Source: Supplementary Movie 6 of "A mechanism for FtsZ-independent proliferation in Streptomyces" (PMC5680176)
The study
The authors deleted the cell division gene ftsZ in Streptomyces venezuelae, a bacterium that grows as branching hyphae, and used live imaging to compare mutant and wild type in growth, internal organisation and response to damage.

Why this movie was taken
It belongs to a set following mycelium in a home-made agarose microfluidic device with GYM medium and the membrane dye FM4-64 (0.5 µg/ml). Identity is unsure: the list describes Movie 6 as a bright-field view of ΔftsZ mutant fragments, but these frames are greyscale fluorescence and better fit the movies started from wild-type S. venezuelae spores (Movies 8-11, FM4-64 channel). S. coelicolor wild type (Movies 12-13, FM5-95, TSB medium) cannot be fully excluded. Brighter signal means more membrane dye. Single panel; the narrow channels (about 1 µm) run vertically in the paper's figure of this device and are not visible in fluorescence; hyphae can grow out of them. Images every 15 min according to the list; no clock or scale bar is seen in the first and last frames.

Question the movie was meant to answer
How is membrane arranged along the hyphae over time, and do changes in one part of the mycelium extend to other parts?

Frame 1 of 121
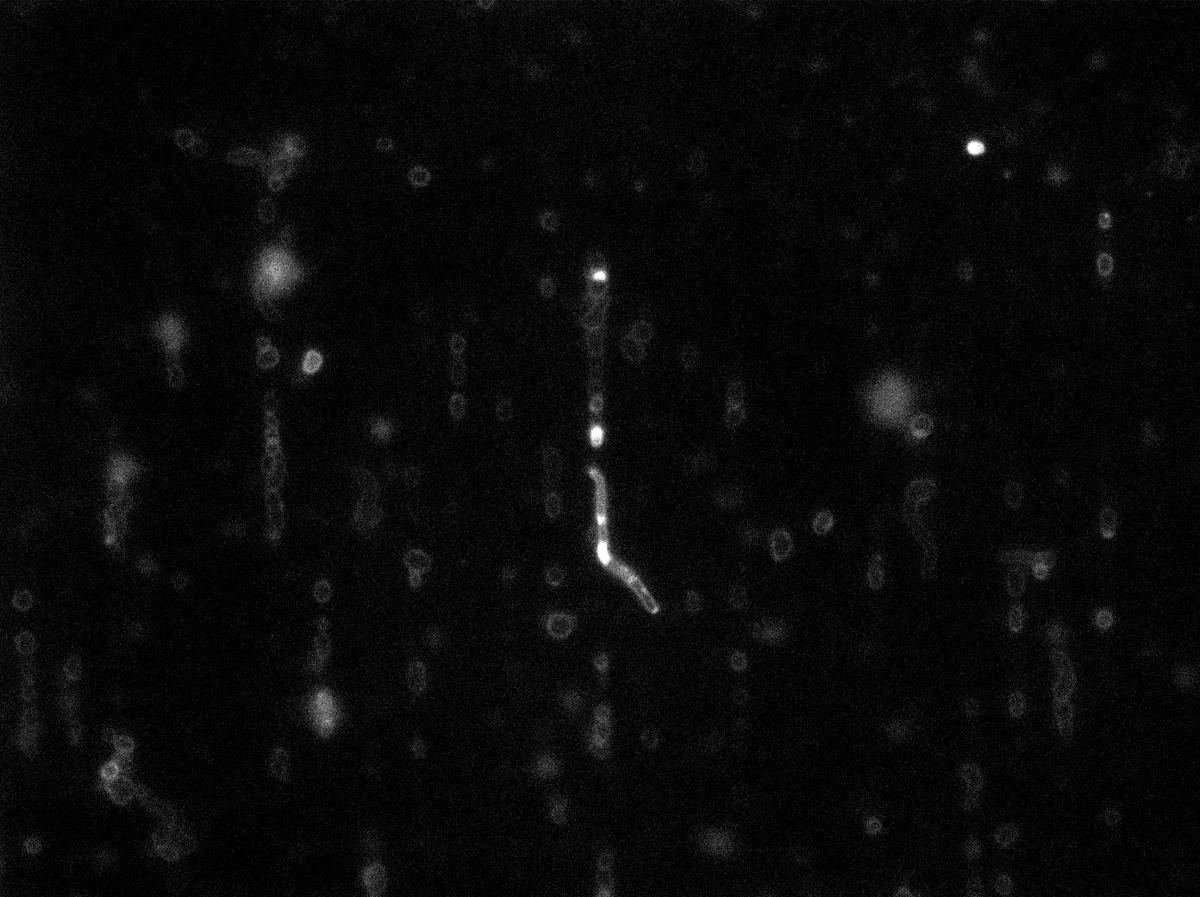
Streptomyces grows from a spore that swells and pushes out one or more germ tubes. In these bacteria, DivIVA-guided wall synthesis extends the tips, branches form behind them, and widely spaced cross-walls divide the hyphae into long compartments that stay joined, so the mycelium behaves partly as one organism. FM4-64 inserts into lipid and reports where membrane lies: the cell envelope, cross-walls, and any extra membrane inside the cytoplasm. The experiment asks how that internal membrane is arranged over time, and whether a change in one compartment reaches its neighbours.

The population is at the spore and early germination stage. Most cells are faint rings, as expected for round or oval spores stained only at their surface, and many sit in files, probably held in the channels. A few elongated outlines suggest germ tubes already starting. One longer, bent cell stains far more strongly than these outlines and carries dye-rich patches inside. It could be an early germling with its spore at the bend and cross-membranes or membrane clusters in its arms, or a hyphal fragment whose envelope leaks; one frame cannot separate these. A few compact cells also stain intensely throughout, perhaps because damaged envelopes admit dye to internal membranes. No connected mycelium exists yet, so communication between compartments cannot be judged. The tube-like growth fits spores of wild type, but does not settle the strain.

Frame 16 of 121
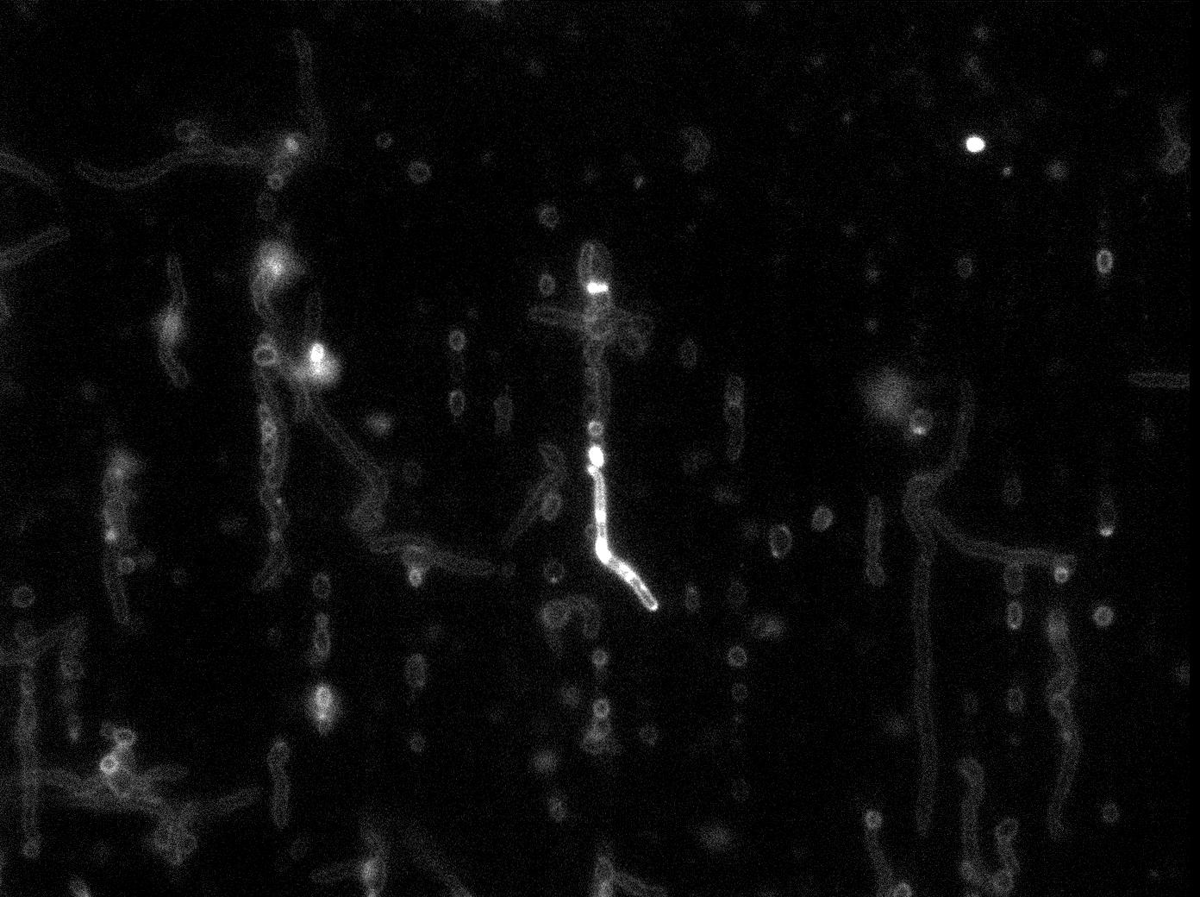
Germination is spreading through the population, and over nearly four hours at the listed interval many spores have turned into tip-extending hyphae. Germ tubes leave their spores in several directions, often across the channel axis, and the longest gains about ten spore lengths as one continuous tube. What looks like its side branch traces back to a neighbouring spore's germ tube growing toward it. Other spores remain rings, so germination is asynchronous. The new hyphae carry dye mainly as parallel envelope lines around a dark lumen, with few clear internal membranes.

The intensely stained bent cell does not take part: neither end advances while its staining rises, first in the older part and then toward its far end, whose lumen was dark at the start. It is probably an arrested or dying fragment with a leaky envelope, though internal membrane build-up is possible. One outlined spore beside the left-hand file also turns solidly stained within this interval, probably another loss of the envelope barrier. A bright cell above the fragment shifts until it abuts it, probably pushed along the channel by growing neighbours. That is contact, with no evidence yet of signalling.

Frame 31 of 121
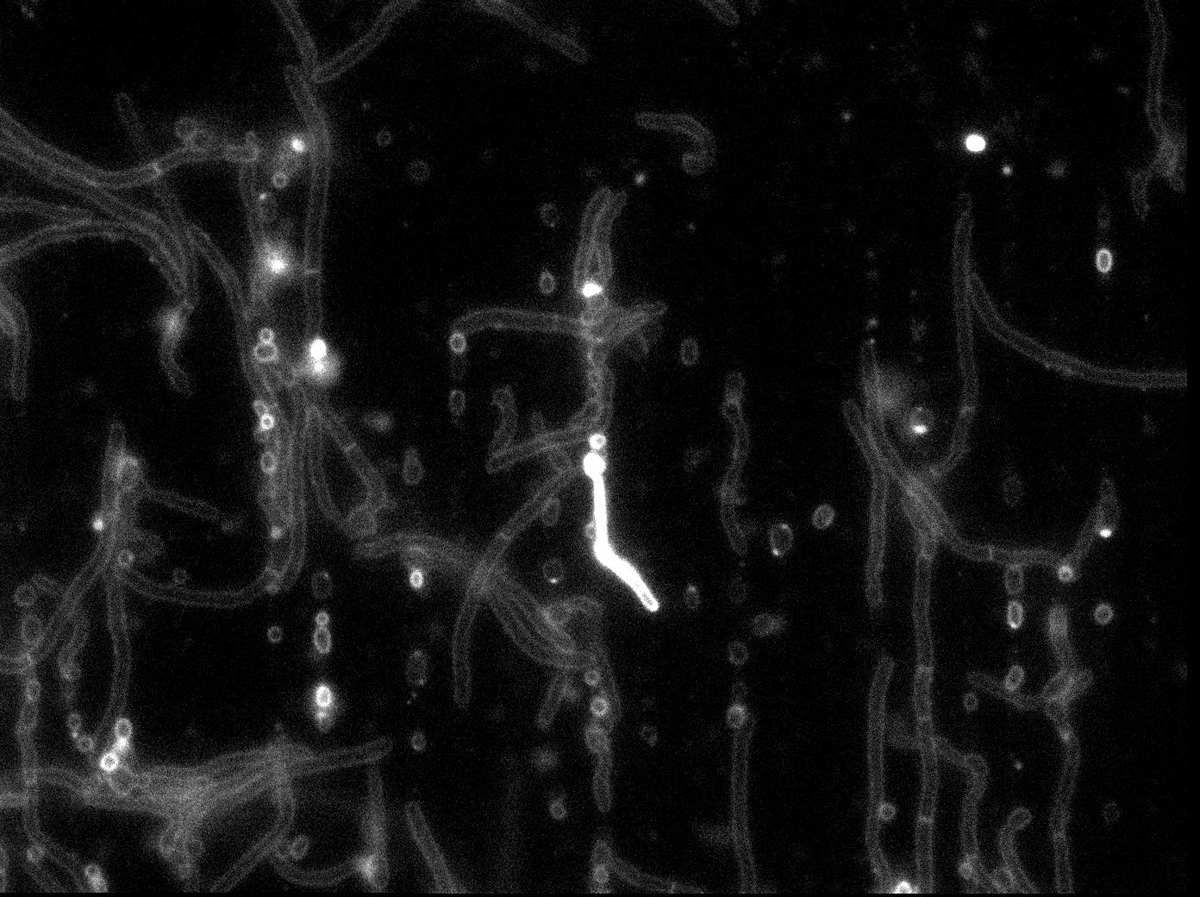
Germlings are becoming a compartmentalised mycelium. Established hyphae now carry thin, dye-rich bands across the lumen well behind their tips; some persist at fixed positions while the tips advance, as expected of vegetative cross-walls. FM4-64 cannot separate cross-walls from cross-membranes, but FtsZ is normally needed for such walls, so this favours wild type over ΔftsZ. Long stretches between bands still show little internal membrane.

Growth is mainly apical: tips add many spore lengths while older segments largely hold their course, presumably through DivIVA-directed wall synthesis. Hyphae follow one another into parallel bundles, while one crosses a bundle and keeps growing, so contact neither stops it nor shows fusion. The apparent new branch on the right-hand upright hypha is a separate hypha that grew in from outside the field. Some spores remain rings.

The intensely stained fragment keeps its length and stains still more strongly, strengthening the case for a leaky, dying cell. Hyphae beside it keep growing without matching staining, so no spread is evident.

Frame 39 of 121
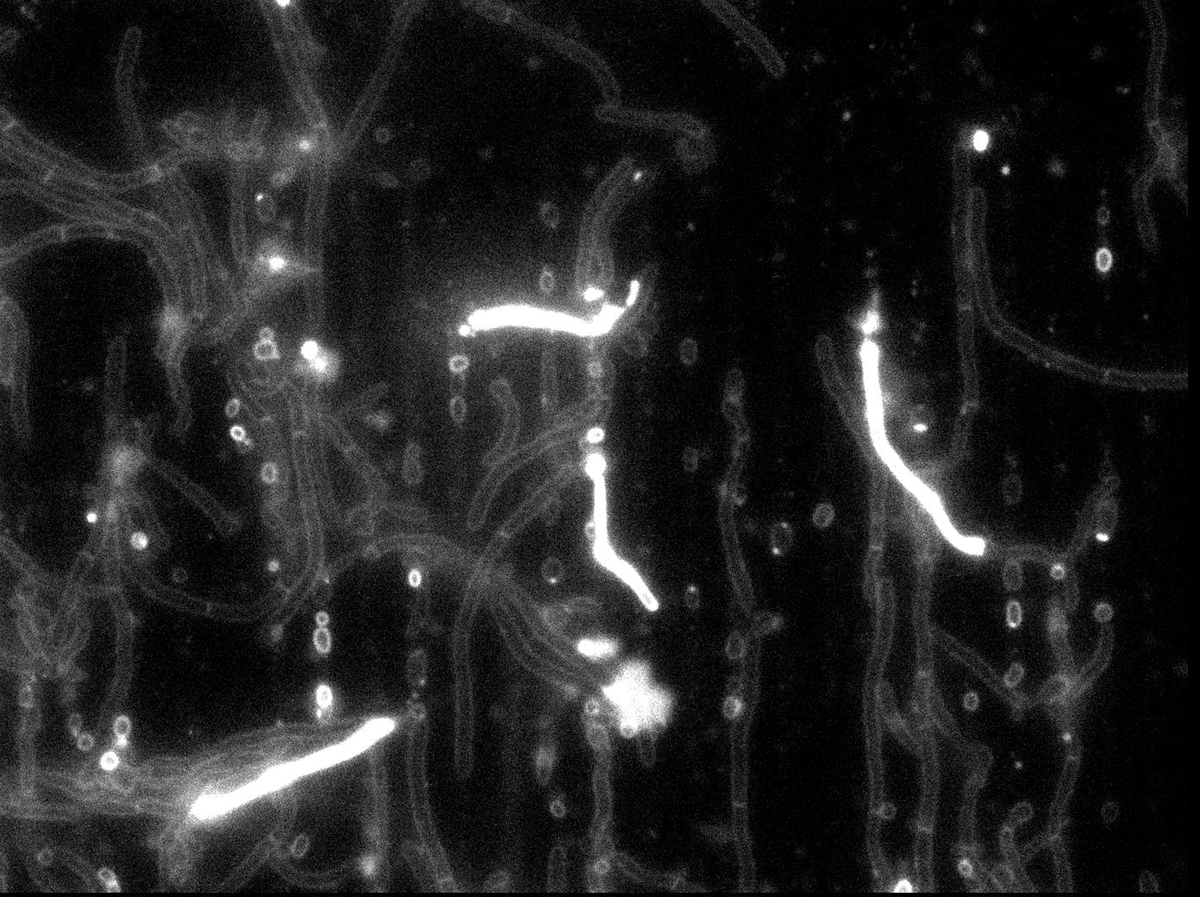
Individual hyphal compartments are now failing abruptly, and some of the damage looks contained by cross-walls. Three hyphae that had faint envelopes fill with FM4-64 one after another within about an hour, each going from dim to saturated within an interval or two. That is too fast for membrane synthesis and fits sudden loss of the envelope barrier, with dye reaching internal membrane and perhaps other cell contents. It also strengthens the dying-cell reading of the first fragment.

In the right-hand hypha, staining stops sharply where a thin band crossed the tube earlier, and the segment beyond stays faint. At its other end, a stained blob appears at the growing tip in the same frame as the filling, so the tip, where the wall is youngest, probably gave way and let contents out. The lower-left hypha stains strongly from its tip, and its older part fills out an interval later, but its inner end is too blurred to show a boundary. In the horizontal germling, a short side arm brightens after the main arm, so damage may have spread or both parts may have failed separately.

Near the central bundle, a late cloud of stained material suggests a hypha bursting and spilling its contents. Neighbouring tips keep extending, so death remains local. The trigger is unknown; dye or light toxicity, turgor stress and phage are all possible.

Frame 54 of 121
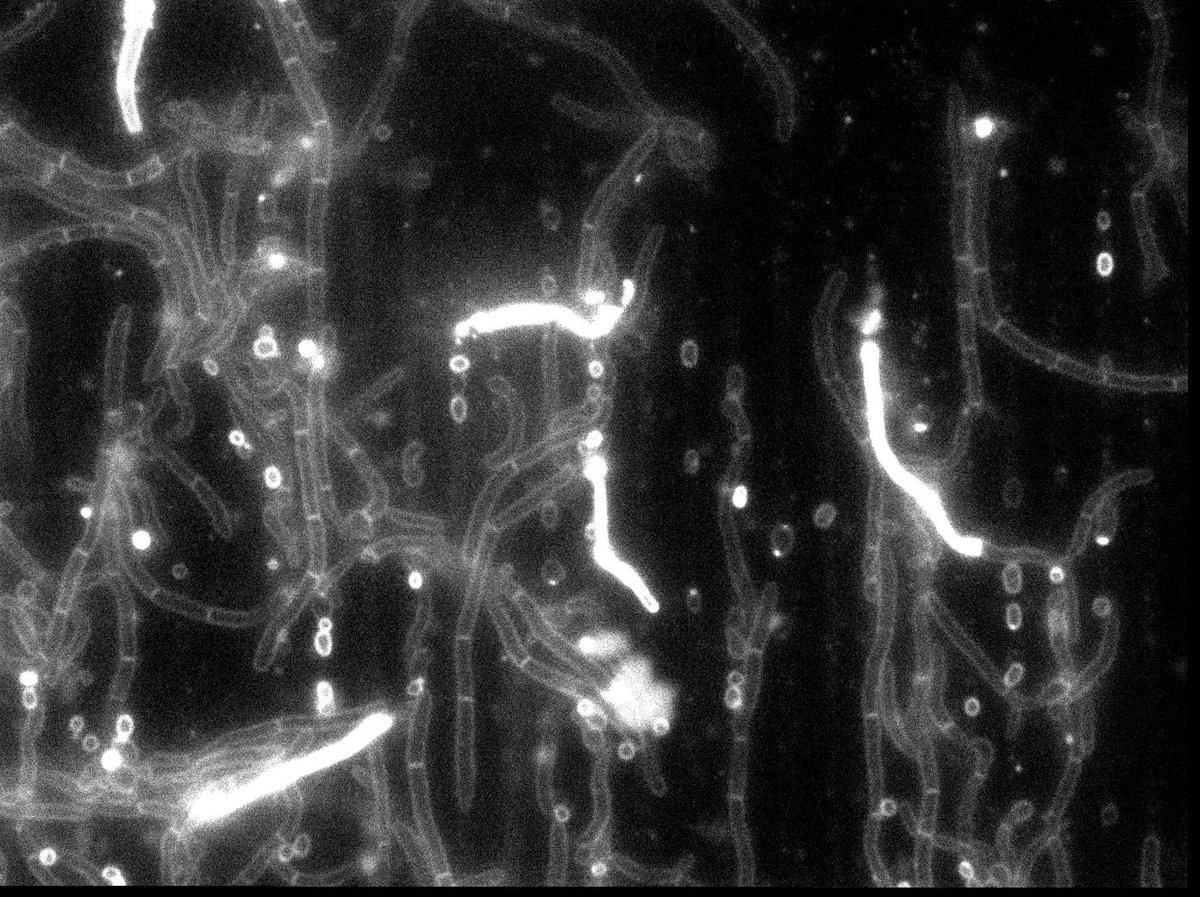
The mycelium is shifting from fast tip growth toward compartmentalisation. Tips still advance, but most gain only a few spore lengths, less than the strongest earlier growth, while clear cross-bands become more numerous along established hyphae. Several of these are new vegetative cross-walls or cross-membranes rather than old ones becoming visible, because they appear in stretches of hypha that were blank while a band nearby was already sharp. In the hypha that crosses the central bundle, a second band arises about three hours after the interval starts, behind its advancing tip. The cause of the slowing is unknown; dye or light stress and nutrient limits are possible.

Death continues sporadically. A faint hypha at the upper left stains abruptly: its envelope and cross-bands light up first and its lumen fills later, more strongly in the older part than at the tip. That order fits dye entering through a failing envelope. The staining extends past at least one apparent band, so cross-walls may not always stop damage, or adjacent compartments failed separately. Containment is therefore not absolute.

In the right-hand hypha, however, the boundary holds for hours; the segment beyond stays faint, and a tip apparently connected to it keeps extending. A few compact cells also saturate, without visibly affecting hyphae nearby.

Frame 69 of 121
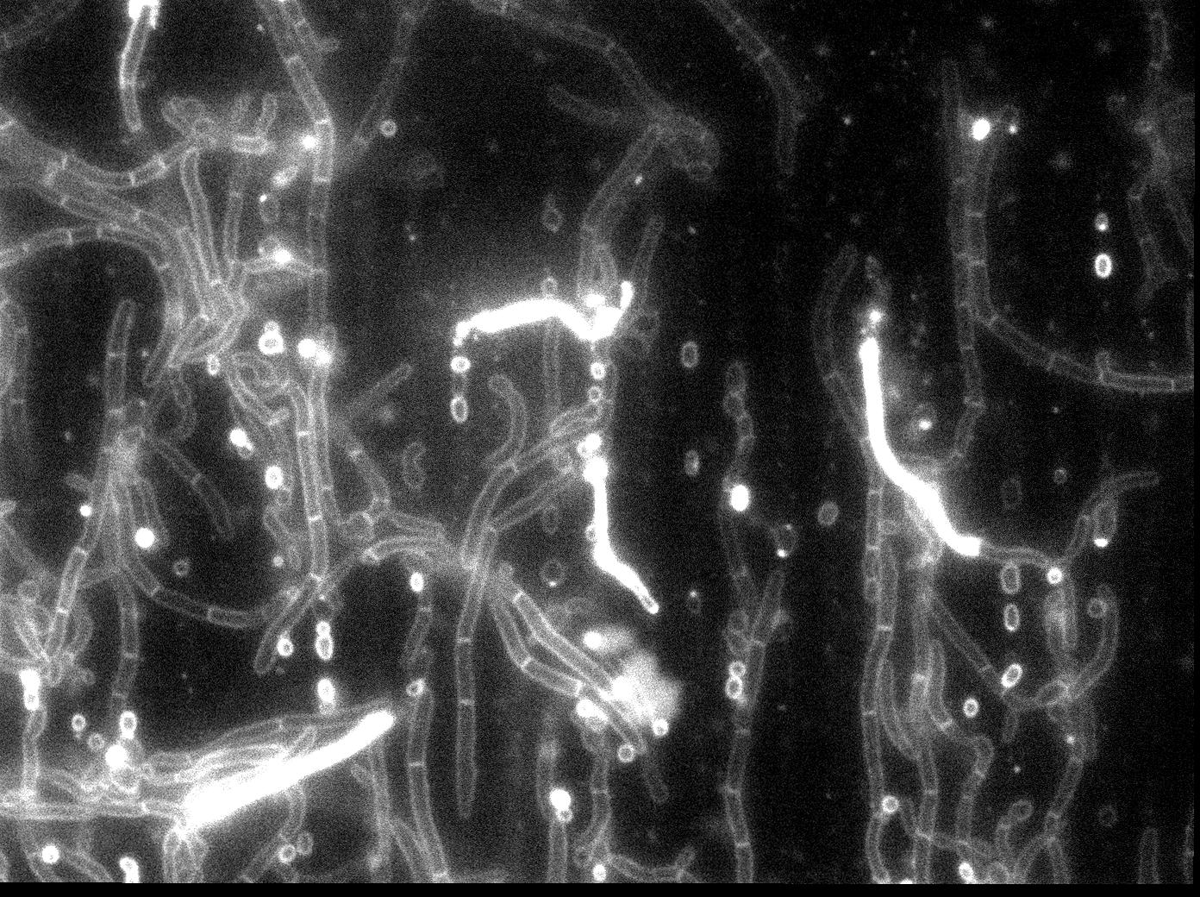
Tip growth has almost stopped across the mycelium, but the hyphae keep dividing themselves into compartments. Most tips advance by about a spore length or less in nearly four hours, though the long upright hypha on the right still extends. Meanwhile new dye-rich bands cross hyphae well behind their tips, in stretches that were blank while a neighbouring band was already sharp; one arises in a right-hand hypha about an hour into the interval and another in a lower-left hypha an hour or so later. Focus or dye accumulation cannot explain that, so septation continues as extension declines. The new bands come singly and hours apart, unlike the rapid, near-synchronous septum ladders that follow the end of growth in sporulating S. venezuelae (PMC8748795), so they are probably vegetative cross-walls. The growth arrest is general rather than mass death, perhaps from nutrient or dye and light stress.

The upper-left dead hypha now loses its lumen staining. Its tip-side part fades first, uncovering envelope and cross-bands, while the older part stays bright. Stained contents probably leak or degrade there, although bleaching could contribute. The burst material likewise thins, exposing intact hyphae beneath.

Near the bottom, a compact cell saturates late without visible spread. The right-hand boundary still holds, so damage there remains confined.

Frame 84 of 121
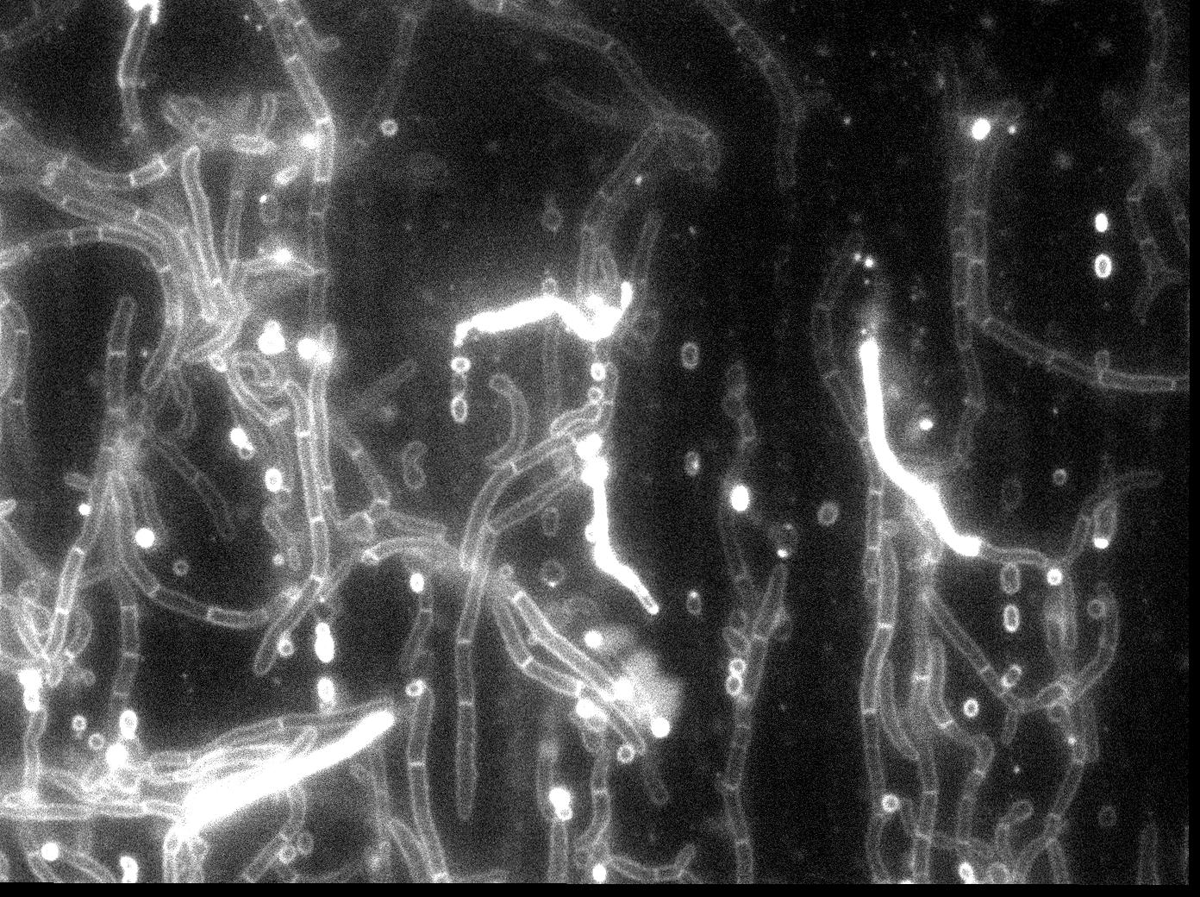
The mycelium is close to a standstill in length, but septation goes on slowly. Tips hardly move over nearly four hours; the upright right-hand hypha gains only about half a spore length. Behind that creeping tip a further band appears across a blank stretch between two bands that were already sharp, so at least this hypha still makes new cross-walls or cross-membranes. That implies some compartments remain metabolically active, although the dye itself does not report metabolism. Most compartments still exclude dye from their lumens, so growth arrest has not become general envelope failure.

Compact, ungrown cells keep failing singly. One at the far right and one in the file left of centre go from outlined to saturated, while intact hyphae nearby stay faint. That fits independent barrier loss rather than a spreading signal.

The upper-left dead hypha keeps losing lumen staining, now in its older part too, while its envelope remains, so its wall outlasts its contents. Beyond the upper end of the right-hand dead hypha, a stained blob breaks into small dots that scatter a few spore lengths along the channel, probably released membrane. The boundary at its other end still holds.

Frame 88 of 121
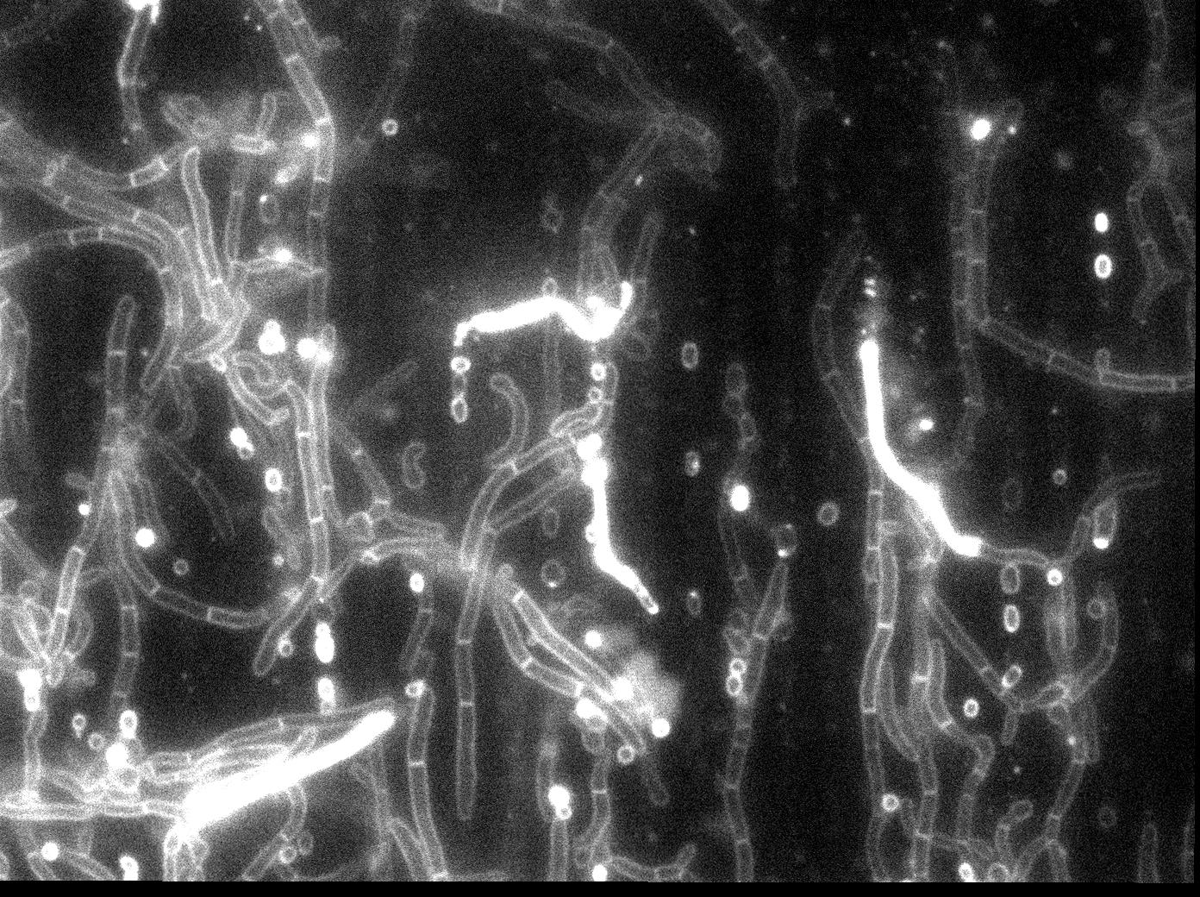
The mycelium stays in its standstill: over about an hour at the listed interval, tips gain no clear length, cross-bands keep their places, and intact compartments still exclude dye from their lumens. No further compartment clearly fails, which fits sporadic, independent deaths better than a wave of damage passing through the mycelium.

The motion is confined to debris from the right-hand dead hypha. Its stained dots shift and regroup just beyond the upper end but remain in that neighbourhood. They are probably membrane vesicles or fragments jostled by thermal motion and loosely held by the channel or remnants of the lysed hypha; a moving phage or live cell is not needed to explain this.

The dead segment itself keeps its length and saturated lumen, while the hypha beyond its lower boundary remains faint. That barrier therefore still holds, although dye alone cannot show whether small molecules pass.

